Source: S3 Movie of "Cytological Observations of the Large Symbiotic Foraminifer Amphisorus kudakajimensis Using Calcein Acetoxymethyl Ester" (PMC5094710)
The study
The authors stain living A. kudakajimensis, a large single-celled reef foraminifer with a many-chambered shell (test) and dinoflagellate symbionts, with calcein AM, and image its cytoplasm and reticulopodia (threadlike pseudopodia) by confocal microscopy.

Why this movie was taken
It appears to belong to the description of cytoplasm inside the chambers, near the boundary between outer and intermediate chambers. The listed caption instead names fine reticulopodia on the test surface; the S3 and S4 captions may be swapped, so the exact region is not certain. The specimen is unfixed, stained with 10 µM calcein AM for 30 min. Green: calcein, released from the dye by esterases in living cytoplasm. Red: autofluorescence of symbiotic dinoflagellates. The paper calls rounded spaces within the green cytoplasm vacuoles. Single panel; which side faces the shell edge is not labelled. 42 frames, about 2.9 s apart, about 2 min by the printed clock. Scale bar 50 µm.

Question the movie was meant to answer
How is the cytoplasm arranged in different chambers, does it or its contents change over time, and do chambers differ?

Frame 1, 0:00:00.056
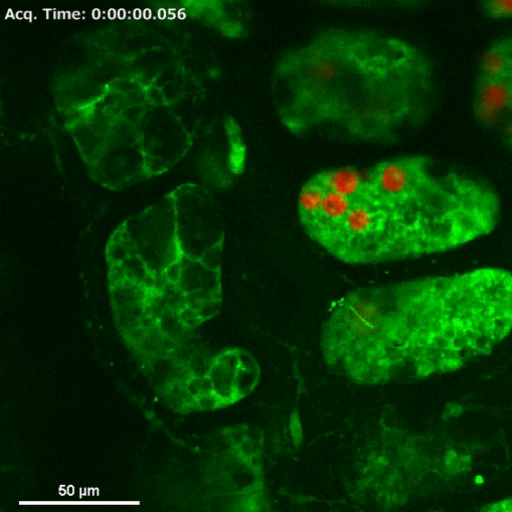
Amphisorus is a single giant cell whose cytoplasm is divided among many small chambers of a calcareous shell, and narrow passages called stolons link the chambers in this genus (PMC7781389). Living cytoplasm cleaves calcein AM and traps the calcein, so the signal reports esterase-active cytoplasm. Vacuoles that exclude the dye appear as voids, and the dinoflagellates show themselves by their own pigment. The movie asks whether chambers differ in this arrangement, and whether their contents move or reorganise within two minutes.

The cytoplasm is alive and already arranged in two ways. In one set of chambers it is foamy, stretched into thin strands and a peripheral film around vacuoles up to roughly 25 µm across, with no symbionts in this plane. In neighbouring chambers it is dense and mostly finely vacuolated, with only a few larger calcein-poor spaces. One dense chamber holds five symbionts about 8–10 µm wide, clustered toward one end; the next shows only a diffuse pigment haze, probably a symbiont outside the focal plane. The foamy chambers are probably the outer ones and the dense ones intermediate. Dimmer chambers may simply lie partly out of focus.

Faint threads and spindle-shaped bodies between chambers are probably cytoplasm in passages or pseudopodia on the shell. A straight filament about 14 µm long, with beads beside it, overlies one dense chamber; it could be a pseudopodium, but one frame cannot settle that or show any movement.

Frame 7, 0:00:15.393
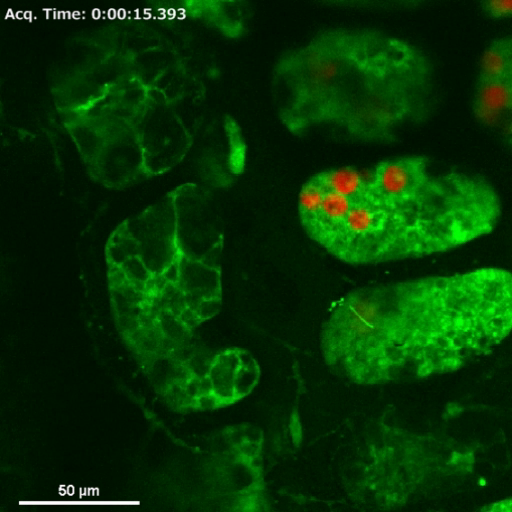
The cytoplasm is reorganising locally while its overall layout stays put. In the foamy chambers, thin strands between vacuoles bend and shift by a few micrometres and parts of the film around the large vacuoles fade, yet the main vacuoles and the long strand dividing two of them remain recognisable. Strands are probably sliding and being pulled by cytoskeletal motors, though some may simply be leaving the focal plane.

The dense chambers remodel too. At the end of the symbiont-bearing chamber away from its cluster, calcein-bright cytoplasm gathers into a more compact patch against the wall while the material above it dims. The five symbionts barely move, so no bulk flow is carrying them along. Their surrounding cytoplasm may hold them, or motion may be confined to smaller compartments.

Elsewhere, a small bright body travels about 2 µm and a nearby cytoplasmic patch becomes more angular. The straight filament neither grows nor bends, so it shows no pseudopodial activity yet.

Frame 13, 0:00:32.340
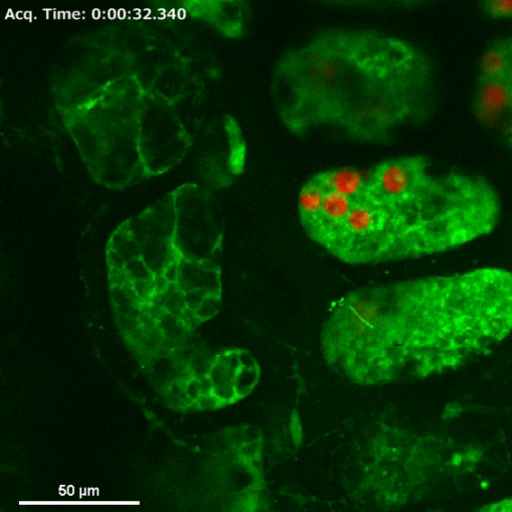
The cytoplasm keeps rearranging within chambers, and the compact patch in the symbiont-bearing chamber loosens. Over about 17 s it spreads along the wall and dims by only about a tenth, ending as a small bright-rimmed ring that is still among the brightest cytoplasm there. Calcein-rich cytoplasm is probably rearranging around a small vacuole or spreading back into its surroundings; the loss is too small to say that it has dispersed. The five symbionts shift by no more than about 1 µm, so this local movement does not carry them along.

In the foamy chambers, strands keep bending and changing their junctions. In the uppermost one, the thick strand near the wall thins and dims while a thin arched film alongside it becomes clearer. In the elongated one, a vacuole against the shoulder wall opposite the long strand has widened from about 9 µm at the start to about 14 µm, as the smaller vacuoles crowded around it become fewer. It may be swelling, fusing with them or rising into the plane.

The angular patch beyond the dense chambers breaks into a rounded body and fainter lobes, and the nearby bright body moves another micrometre or so, now with a thin thread reaching toward it, as expected if cytoplasmic strands connect these bodies. The straight filament still does not move, making an active pseudopodium less likely.

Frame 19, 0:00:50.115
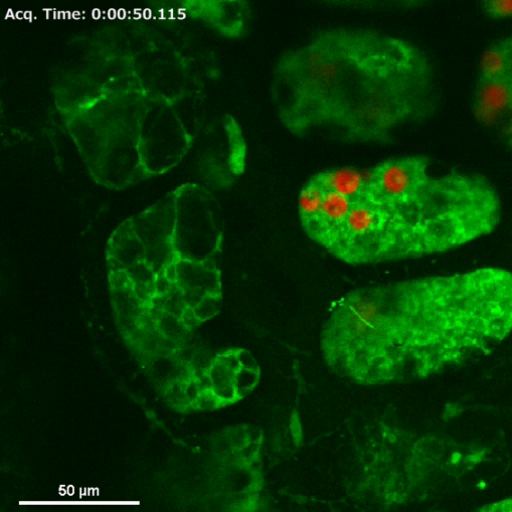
The dense cytoplasm in the symbiont-bearing chamber makes room for larger vacuoles. At the end away from the cluster, a small calcein-poor space widens over about 18 s to roughly 10 µm and becomes rounder, while the bright patch beside it narrows to a streak and loses more signal. At the nearby edge, a shallow indentation becomes a clearer rounded void with a thin rim. These vacuoles probably drifted into the focal plane, pushing cytoplasm aside; swelling or fusion could also produce them, and one plane cannot decide. A second, darker space deeper in the chamber was there from the start and stays, so such vacuoles are a regular part of this cytoplasm. The five symbionts shift by about 1 µm or less.

In the foamy chambers, films keep redrawing vacuole outlines. In the uppermost one, the upper part of the strand dividing two vacuoles fades while a round vacuole near the lower wall becomes better defined. In the elongated one, the shoulder vacuole continues to widen, to about 15 µm, and the film around the largest vacuole becomes more complete.

The neighbouring dense chamber changes mainly in fine texture, and the filament stays still. Beyond it, the rounded bright body separates from its neighbour, which draws out into an elongated body about 8 µm long.

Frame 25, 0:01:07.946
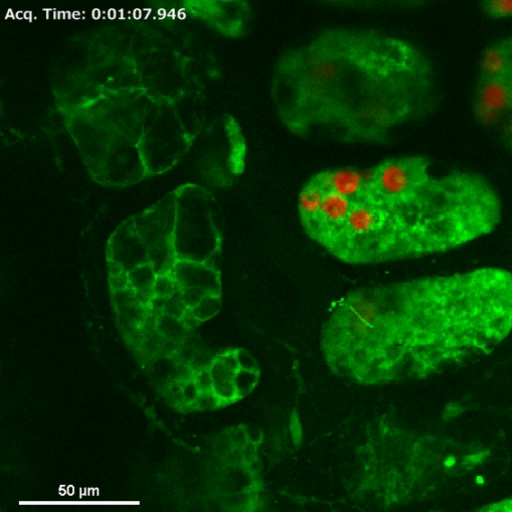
The denser neighbouring chamber, which had changed mainly in fine texture, now remodels more clearly. Within about 12 s, its mottled cytoplasm near one long edge draws into a strand nearly 20 µm long, with finer branches toward that edge, bordering a calcein-poor space. Cytoplasm may be pulled along microtubule tracks, as in foraminiferal pseudopodia (PMC10361809), or squeezed into a film between neighbouring vacuoles, or the strand may partly have entered the plane. The filament stays fixed beside this activity, so it is probably not part of it.

In the symbiont-bearing chamber, the widened vacuole blurs in outline but remains as calcein-poor as before, and the void at the edge persists, so neither was a brief flicker. The symbionts still shift by about 1 µm or less, but the one nearest the chamber end loses pigment signal over part of its profile since 0:32, as if it has turned or slipped slightly in depth.

In the elongated foamy chamber, strands reconnect into rounder, more complete vacuole outlines and the shoulder vacuole reaches about 17 µm, while the uppermost chamber's thick strand dims. Beyond the dense chambers, a bright body rounds up and moves about 3 µm, separating further from its elongated neighbour; another moves about 2 µm.

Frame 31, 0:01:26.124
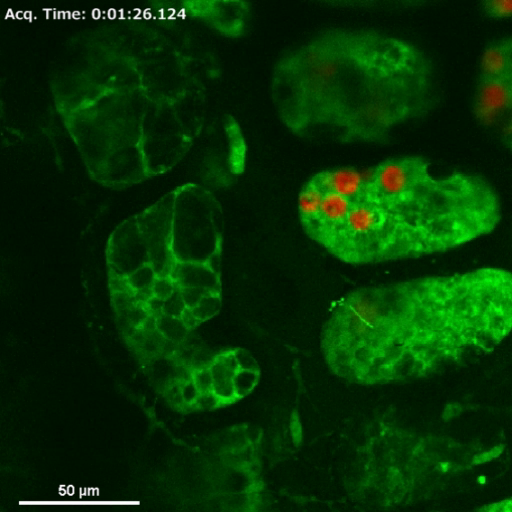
The strand in the dense neighbouring chamber persists and sharpens instead of dissolving. It now stands out more strongly against the calcein-poor spaces on both sides, and rounded, vacuole-like spaces become clearer toward the filament-bearing end, so the strand probably marks cytoplasm confined between vacuoles more than a passing stream. Dense and foamy chambers thus seem to differ more in vacuole size and packing than in whether they remodel.

In the symbiont-bearing chamber, an irregular loop of bright cytoplasm beside one symbiont resolves into a crisp ring about 5 µm wide, probably cytoplasm around a small vacuole. The widened vacuole at the other end begins to fill in. The symbionts still shift by less than about 1 µm.

In the elongated foamy chamber, the shoulder vacuole grows to about 20 µm, while smaller vacuole outlines become rounder and sharper. In the uppermost chamber the fine cross-strands fade, but the round vacuole by the lower wall stays outlined, with a film arching over it from the dividing strand.

Beyond the dense chambers, the elongated body stretches from about 10 to 14 µm and moves about 5 µm, away from its rounded neighbour, which shifts about 3 µm and shrinks or leaves focus. Their opposite paths argue against specimen drift. A cytoplasmic patch alongside the dense chamber opens a small calcein-poor centre and becomes ring-like.

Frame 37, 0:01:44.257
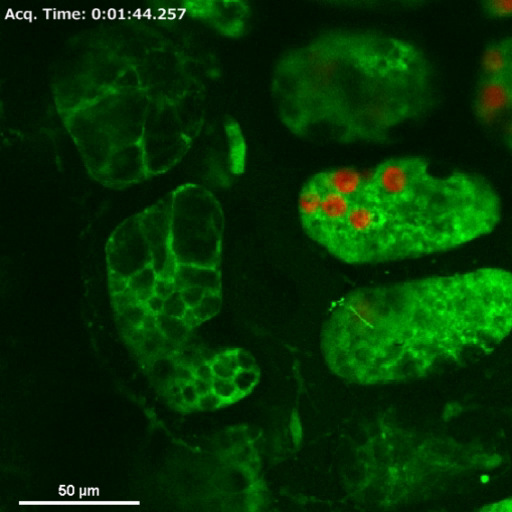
The foamy cytoplasm is subdividing one part of its chamber while a large vacuole holds its gain in another. In the lower lobe of the elongated chamber, one tall vacuole becomes two stacked rounder ones over 10–18 s, as a film strengthens across its middle from its side junctions; a smaller neighbour splits the same way. The two daughter outlines together cover nearly the area of the original, about 125 against 135 µm², so the film partitions the same space instead of a new vacuole pushing it aside. Pinching would explain this, though an oblique film tilting into the plane remains possible. Farther up, the shoulder vacuole reaches about 21 µm, the base of the long strand swells, and the cross-film beneath the largest vacuole straightens, consistent with cytoplasm sliding along strands and films under tension.

In the uppermost chamber, the film arching over the round vacuole by the lower wall becomes clearer. The dense neighbouring chamber keeps its strand, and calcein-poor spaces open more clearly against its long edge. The symbionts still shift by less than about 1 µm, and the filament stays fixed.

Beyond the dense chambers, the rounded body flattens and fades into a thin strand within about 10 s, and the elongated body shortens, dims and shifts about 3 µm. Both were probably moving through depth or merging back into the surrounding cytoplasm; a third, small bright body stays put.

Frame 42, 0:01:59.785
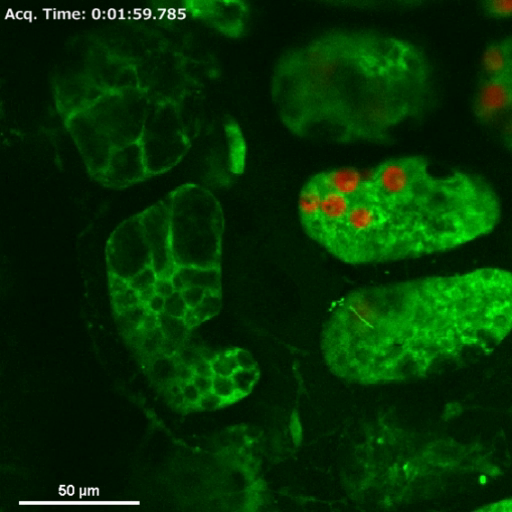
The cytoplasm keeps redrawing vacuole outlines without any chamber losing its basic arrangement. In the elongated foamy chamber, the swelling at the long strand's base shrinks and a ring about 7 µm wide sharpens beneath it. Cytoplasm may have drained from the swelling into films around the small vacuole, though focus may contribute. The lower honeycomb persists, and the shoulder vacuole, about 9 µm wide at the start, ends near 21 µm. In the uppermost chamber, the upper part of the dividing strand fades again, while the film around the round vacuole by the lower wall thickens and closes it off from the lumen above.

In the dense neighbouring chamber, the long-lived strand stands out as strongly as at any time, and rounded vacuoles along its long edge become slightly clearer. In the symbiont-bearing chamber, small voids appear beside the marginal notch, yet the symbionts stay within about 1 µm. Beyond the dense chambers, the remains of the elongated body move about 4 µm further and shrink; the filament remains still, so it is probably inert or external.

Over two minutes, both chamber types remodel: large vacuoles separated by thin films versus dense cytoplasm around smaller ones, without visible bulk flow between chambers.

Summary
Amphisorus divides one cell's cytoplasm among shell chambers, and here the chambers in focus remodel their contents within a stable overall layout. Foamy chambers consist of thin calcein-bearing films and strands around large vacuoles; dense chambers have finer vacuolation, and one holds five symbionts clustered toward one end. The largest sustained change is in the elongated foamy chamber, where one vacuole against the wall grows from about 9 µm at the start to 15 µm at 0:50 and 21 µm by the end, while a neighbouring compartment in the lower lobe keeps its size. Between 1:26 and 1:44, a tall vacuole in that lobe is partitioned into two. In the symbiont-bearing chamber, a compact bright patch at 0:15 loosens by 0:32 and declines further by 0:50, as a vacuole about 10 µm wide opens beside it and then partly fills in after 1:08. The neighbouring dense chamber forms a strand nearly 20 µm long at 1:08, which sharpens and lasts to the end. The symbionts shift about 1 µm or less between compared times, so these rearrangements do not carry them along. Cytoskeletal motors and film tension probably drive the remodelling, but vacuoles moving through one optical plane could produce many of the same changes.

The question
The movie answers this partly. Chambers clearly differ in arrangement: at 0:00 and 1:59, foamy chambers have large vacuoles separated by thin films and no symbionts in this plane, whereas dense ones have smaller vacuoles and some contain symbionts. Contents change over time in both types, shown by the growing vacuole and the partition in the elongated foamy chamber and by the strand in the dense one. Symbionts stay nearly in place, and no bulk flow between chambers is visible. The movie does not establish which chambers are outer or intermediate, whether vacuoles swell, divide, fuse or merely cross the plane, or whether these differences hold across the shell. In a companion movie (S4), most chambers hold many symbionts in more even cytoplasm, so the foamy state is not universal.

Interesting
First, within one foamy chamber a vacuole enlarges more than fivefold in profile area, steadily over two minutes, while another is partitioned. Small vacuoles around the first disappear, so fusion is plausible, as is fluid uptake or a large vacuole rising into the plane; dye or laser light could also provoke it. The change is clear, its cause uncertain. The filament and symbionts stay in focus, which argues against a shift of the whole specimen. Fast z-stacks at different light doses would separate growth from vertical movement.

Second, the symbionts hold position while nearby cytoplasm remodels, yet the leftmost one changes its internal pigment pattern, especially from 0:32 to 1:08, while pigment signal in all five ends about 5–20% lower. The general decline may be bleaching; the leftmost one's patchy loss suggests turning or a small change in depth. Limited displacement is fairly certain; turning is tentative. Three-dimensional tracking with actin or microtubule disruption could test whether they are anchored.

Third, calcein-bright bodies beyond the dense chambers move independently: from 1:08 to 1:26, an elongated one travels about 5 µm away from a rounded one, which then fades into a thin strand by about 1:38. They were parts of one angular patch before 0:32, and thin threads run near them, so they are more likely cytoplasm of the foraminifer, in strands or pseudopodia, than separate organisms. Motion is clear, identity unproven; membrane and DNA stains with z-stacks would distinguish these.

